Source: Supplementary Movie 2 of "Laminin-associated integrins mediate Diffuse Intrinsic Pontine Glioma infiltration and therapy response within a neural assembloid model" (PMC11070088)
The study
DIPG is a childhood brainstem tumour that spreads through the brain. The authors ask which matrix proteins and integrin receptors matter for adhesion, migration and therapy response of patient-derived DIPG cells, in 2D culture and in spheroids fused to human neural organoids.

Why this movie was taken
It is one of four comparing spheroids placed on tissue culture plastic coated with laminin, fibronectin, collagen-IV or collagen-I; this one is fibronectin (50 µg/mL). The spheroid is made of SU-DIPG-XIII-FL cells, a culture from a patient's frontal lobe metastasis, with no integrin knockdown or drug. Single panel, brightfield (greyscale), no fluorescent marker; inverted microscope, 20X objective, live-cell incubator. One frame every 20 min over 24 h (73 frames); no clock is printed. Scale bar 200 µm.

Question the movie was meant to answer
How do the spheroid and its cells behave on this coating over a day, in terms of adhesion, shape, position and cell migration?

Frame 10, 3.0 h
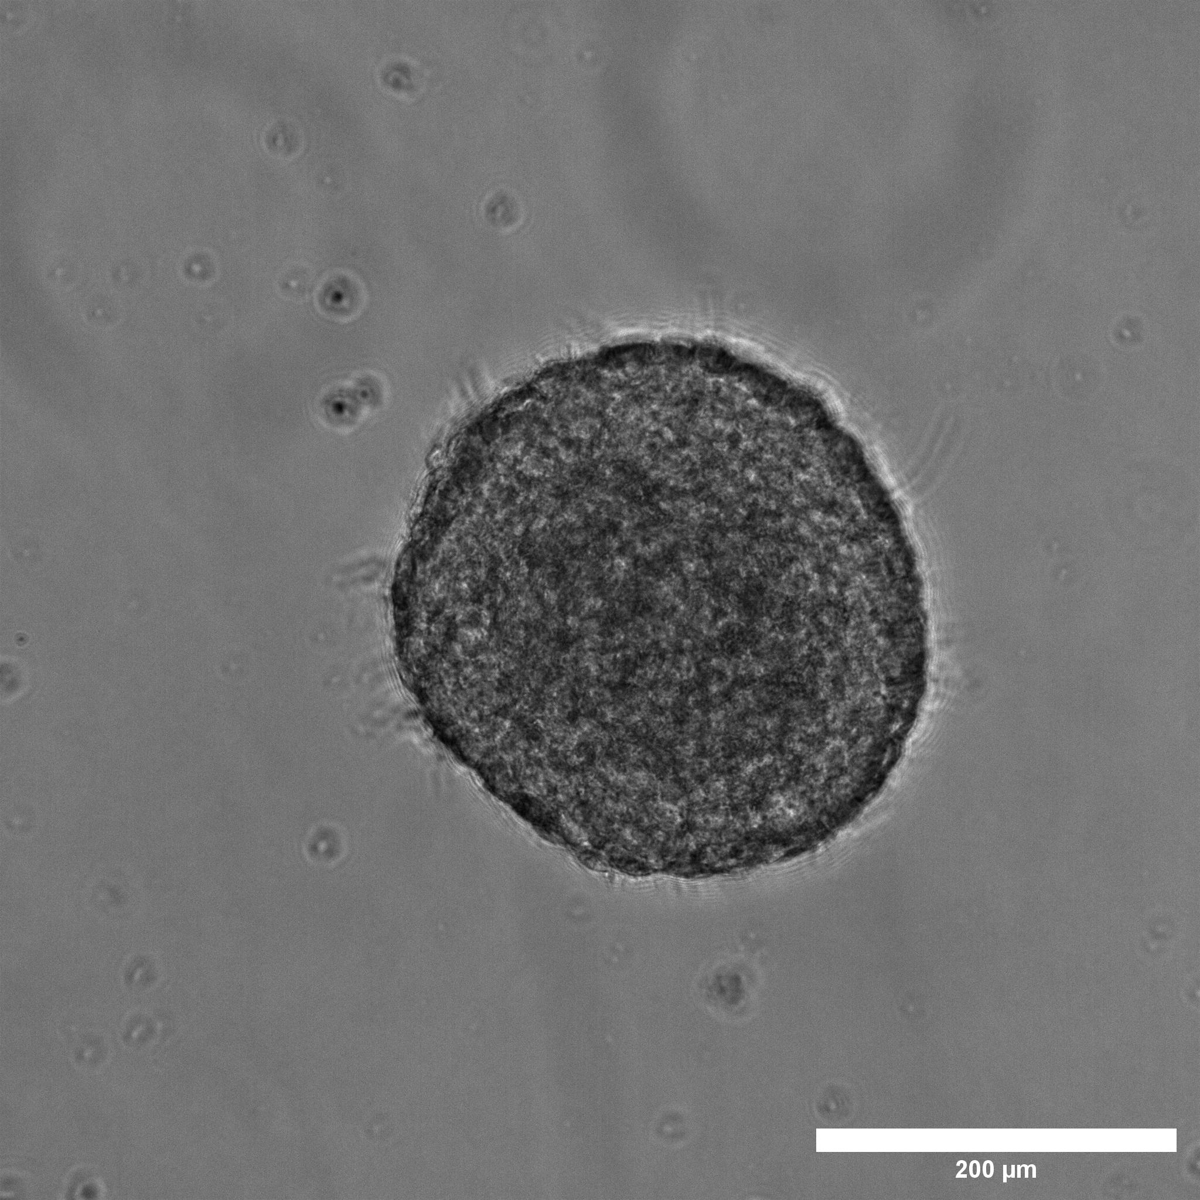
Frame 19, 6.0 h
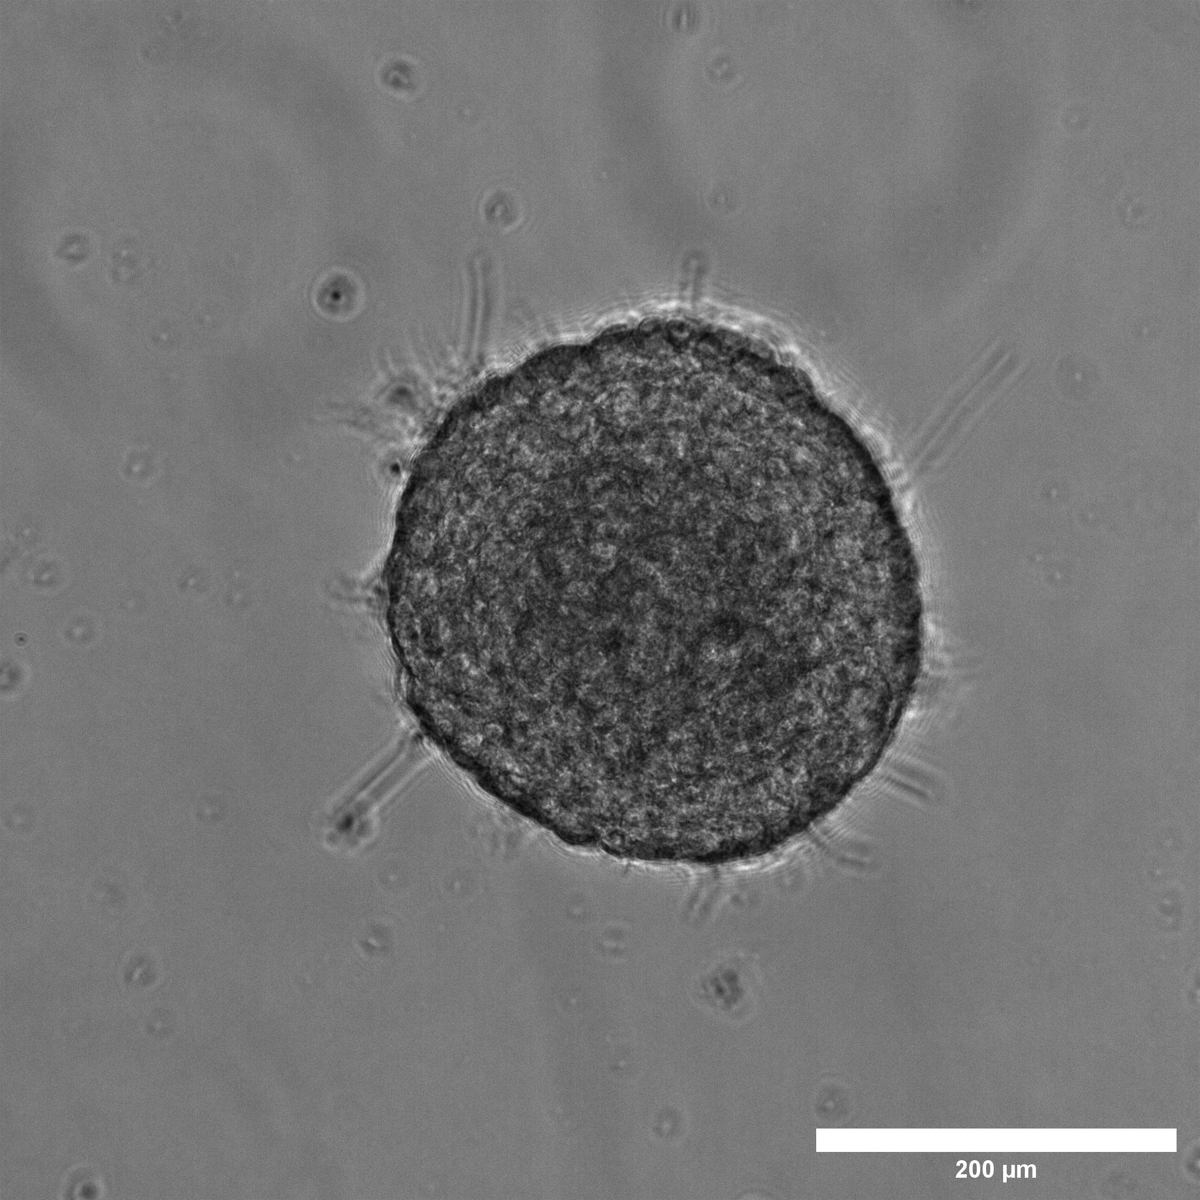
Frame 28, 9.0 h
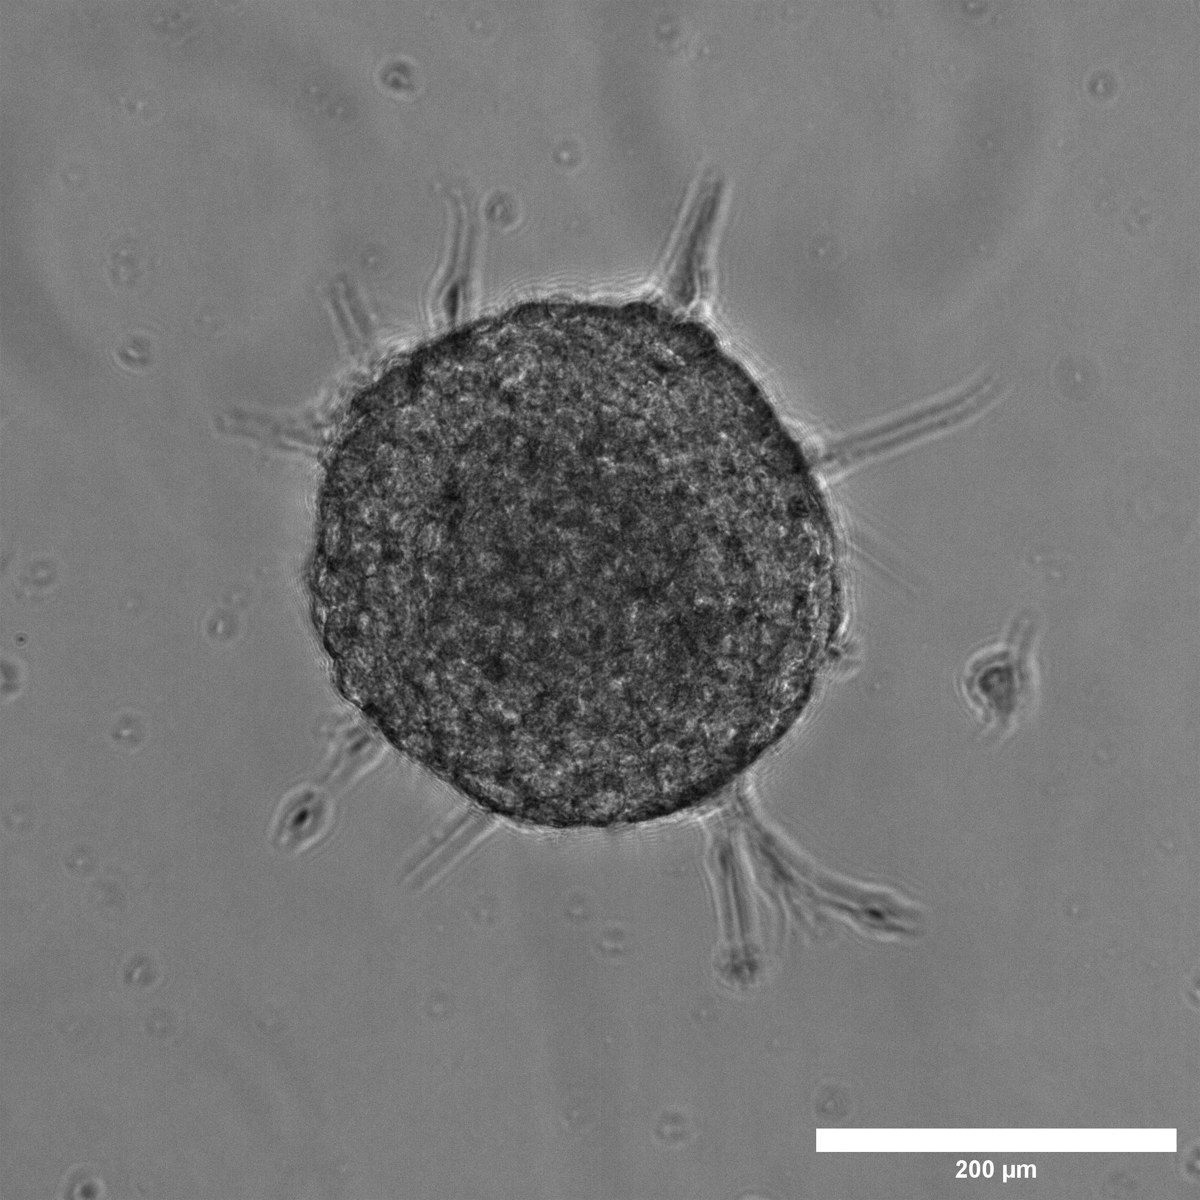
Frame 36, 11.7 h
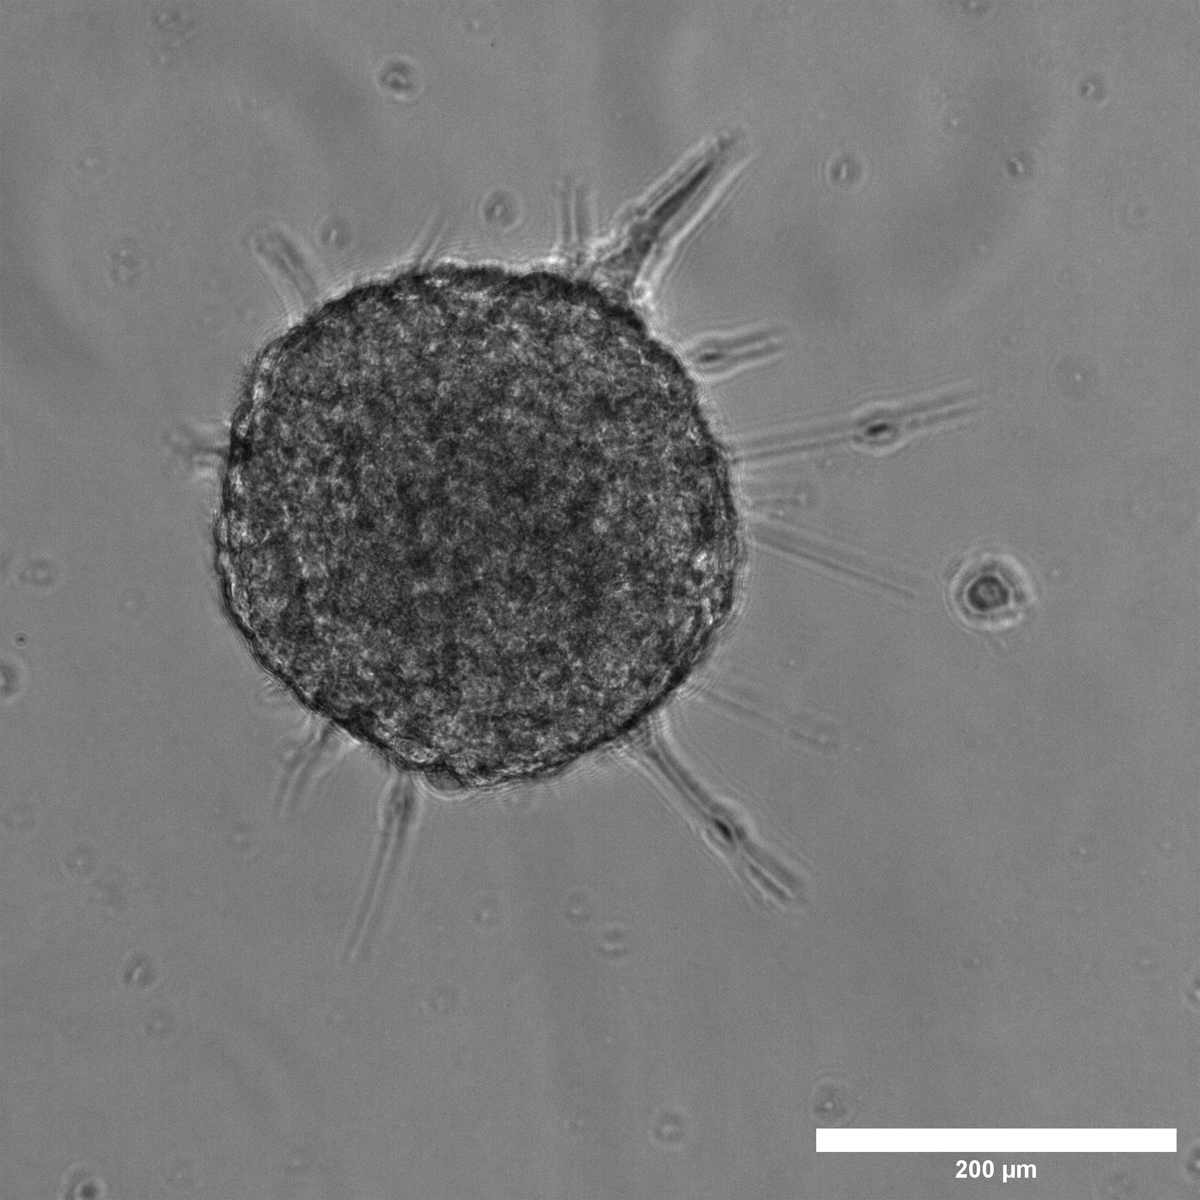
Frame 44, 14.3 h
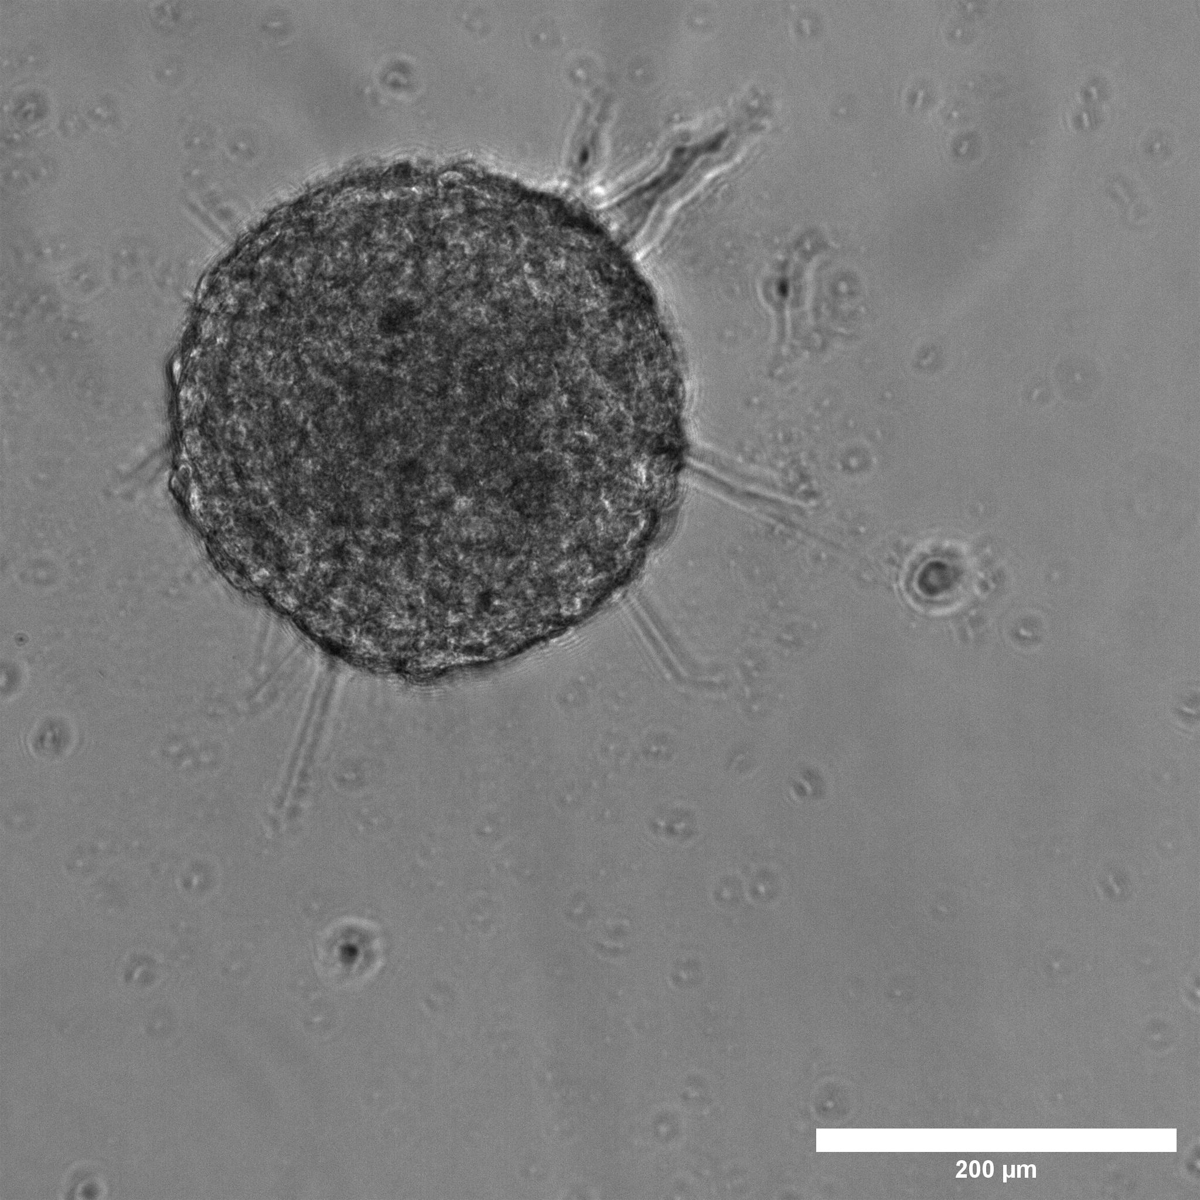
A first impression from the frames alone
The spheroid travels away from the side carrying most of its long processes. Seen: from about 9 to 14 h the longest, most numerous and body-bearing processes lie on the trailing and side flanks. The flank facing travel carries only a few short, faint ones, yet the spheroid moves that way at its fastest. Inference: if visible processes were the main motors, the net pull should point backward. The drive may instead come from hidden basal cells or short leading adhesions. The long trailing processes would then be mostly tethers drawn out from fixed tips as the mass leaves. This goes against a simple count-based tug-of-war and would make process length a poor proxy for traction. It matters for reading such assays, because a spheroid that looks most invasive on one side may be moving the other way.

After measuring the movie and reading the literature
Walking tumour ball trails its longest tethers
In one filmed brainstem-tumour cell ball on fibronectin, the longest extensions sat at the back while it walked, although before it set off the visible extensions were mostly on the side it later moved towards; two of the three rear tips followed stayed put while the body left.

What is missing comes first: force was not measured, basal cells are hidden, and no second movie on fibronectin alone is available. Everything below is one spheroid.

The spheroid really does walk. It barely moves for three hours, then accelerates to about 24 µm/h near 12 h, up-left and later more upward. The dish is steady.

The first reader was right about length and not about number. While it travels, process length is biased to the rear in 7 of 7 sampled frames, under all 12 detector settings tried. Rear processes average about 61-78 µm, against 41-51 µm at the front, between 10 and 13 h. But the rear has more processes in only 4 of 7 frames. If each process is weighted once, the bias nearly vanishes in some frames (+0.02 at frame 28, -0.07 at 43), and a front-half process reaches 98 µm at frame 40.

What came before was missed. Between 3 and about 5.7 h, before or just as it left, visible length lay towards the side it later travelled to, in 5 of 5 sampled frames under all settings; this was gone by frame 20-22 (cluster). At frame 7, when almost nothing was detectable, it was not so. This allows a tug-of-war in which early front attachment helps choose direction, but one departure cannot show a forecast. During travel, process direction did not predict later velocity; it matched the reverse of past travel.

Tip behaviour explains part of the later pattern. Of three rear tips followed, two stayed put while their processes grew from 80 to 150 and from 50 to 119 µm; the third slid after the body. Both front tips followed advanced at about half and four-fifths of body displacement (hand-read). Rear length is therefore largely a record of departure, though not all passive: one process grew before departure and new ones formed on the trailing side.

Other movies do not repeat it (0 of 5). The alphaV knockdown spheroid moved with spikes leading. Laminin and scrambled control spread. A collagen-IV spheroid without long processes shifted about 11 µm/h early on, and one detached cell here co-moved with the spheroid, so passive drift remains a live, less likely rival.

The paper reports walking and measures only area. The nearest other paper opened treats vector cancellation of protrusion forces in single glioblastoma cells. What remains new is a small case: in this spheroid, long processes mark where the body has been at least as much as where it is being pulled.

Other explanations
1) Hidden basal traction drives movement and visible processes do not matter (about 20%): fits everything seen; untestable at this focal plane. 2) Passive drift or tilt with sticking rear processes (about 15-20%). For: a collagen-IV spheroid without long processes moved about 11 µm/h over its first 4 h with a steady stage; a detached cell on the trailing side co-moved up-left at about 15 µm/h; the top-right cell shared the upward component. Against: this spheroid stayed nearly still for 3 h, then reached 24 µm/h and turned; the bottom cell ended within about 40 px of its start, and the top-right cell went right while the body went left. 3) Stage drift: rejected. 4) Chance in one spheroid with about 7-13 processes per frame: cannot be excluded for the counts or for the early direction, since frames are not independent and there is one departure. 5) Front processes hidden under the overhanging body: possible, would shorten visible front length.

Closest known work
PMC11070088 (source, opened by keyword passages): same walking; left as new are the rear length bias, the early forward bias and tip behaviour in this one spheroid. PMC13606977 (nearest other paper opened, keyword passages): single glioblastoma cells on fibronectin/laminin; protrusion forces can cancel as a vector sum, and shape asymmetry alone does not account for directional persistence, which is the same general point; it concerns single cells, and does not, in the passages read, treat spheroids or rear tethers. Not opened, abstracts only: PMC12822358 (neural crest clusters, rear contractility and front protrusions) and PMC7479147 (posterior contractility in germ-cell clusters). Running or stick-slip cell aggregates are recalled from memory; checks did not find them, so this is a lead and not a test.

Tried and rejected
Stage drift rejected. 'Most processes at the rear' by count not supported (4 of 7 frames). Process direction as predictor of later velocity during travel: negative at every lag tested (-0.25 to -0.83), so no forecast there. The early-bias result survived changes of threshold, minimum length and rim exclusion. alpha6 knockdown segmentation failed in some frames, and phase correlation in feature-poor patches of the collagen-IV and alphaV movies gave false shifts; not used. Passive drift reduced, not excluded. Supplement figure images could not be opened.

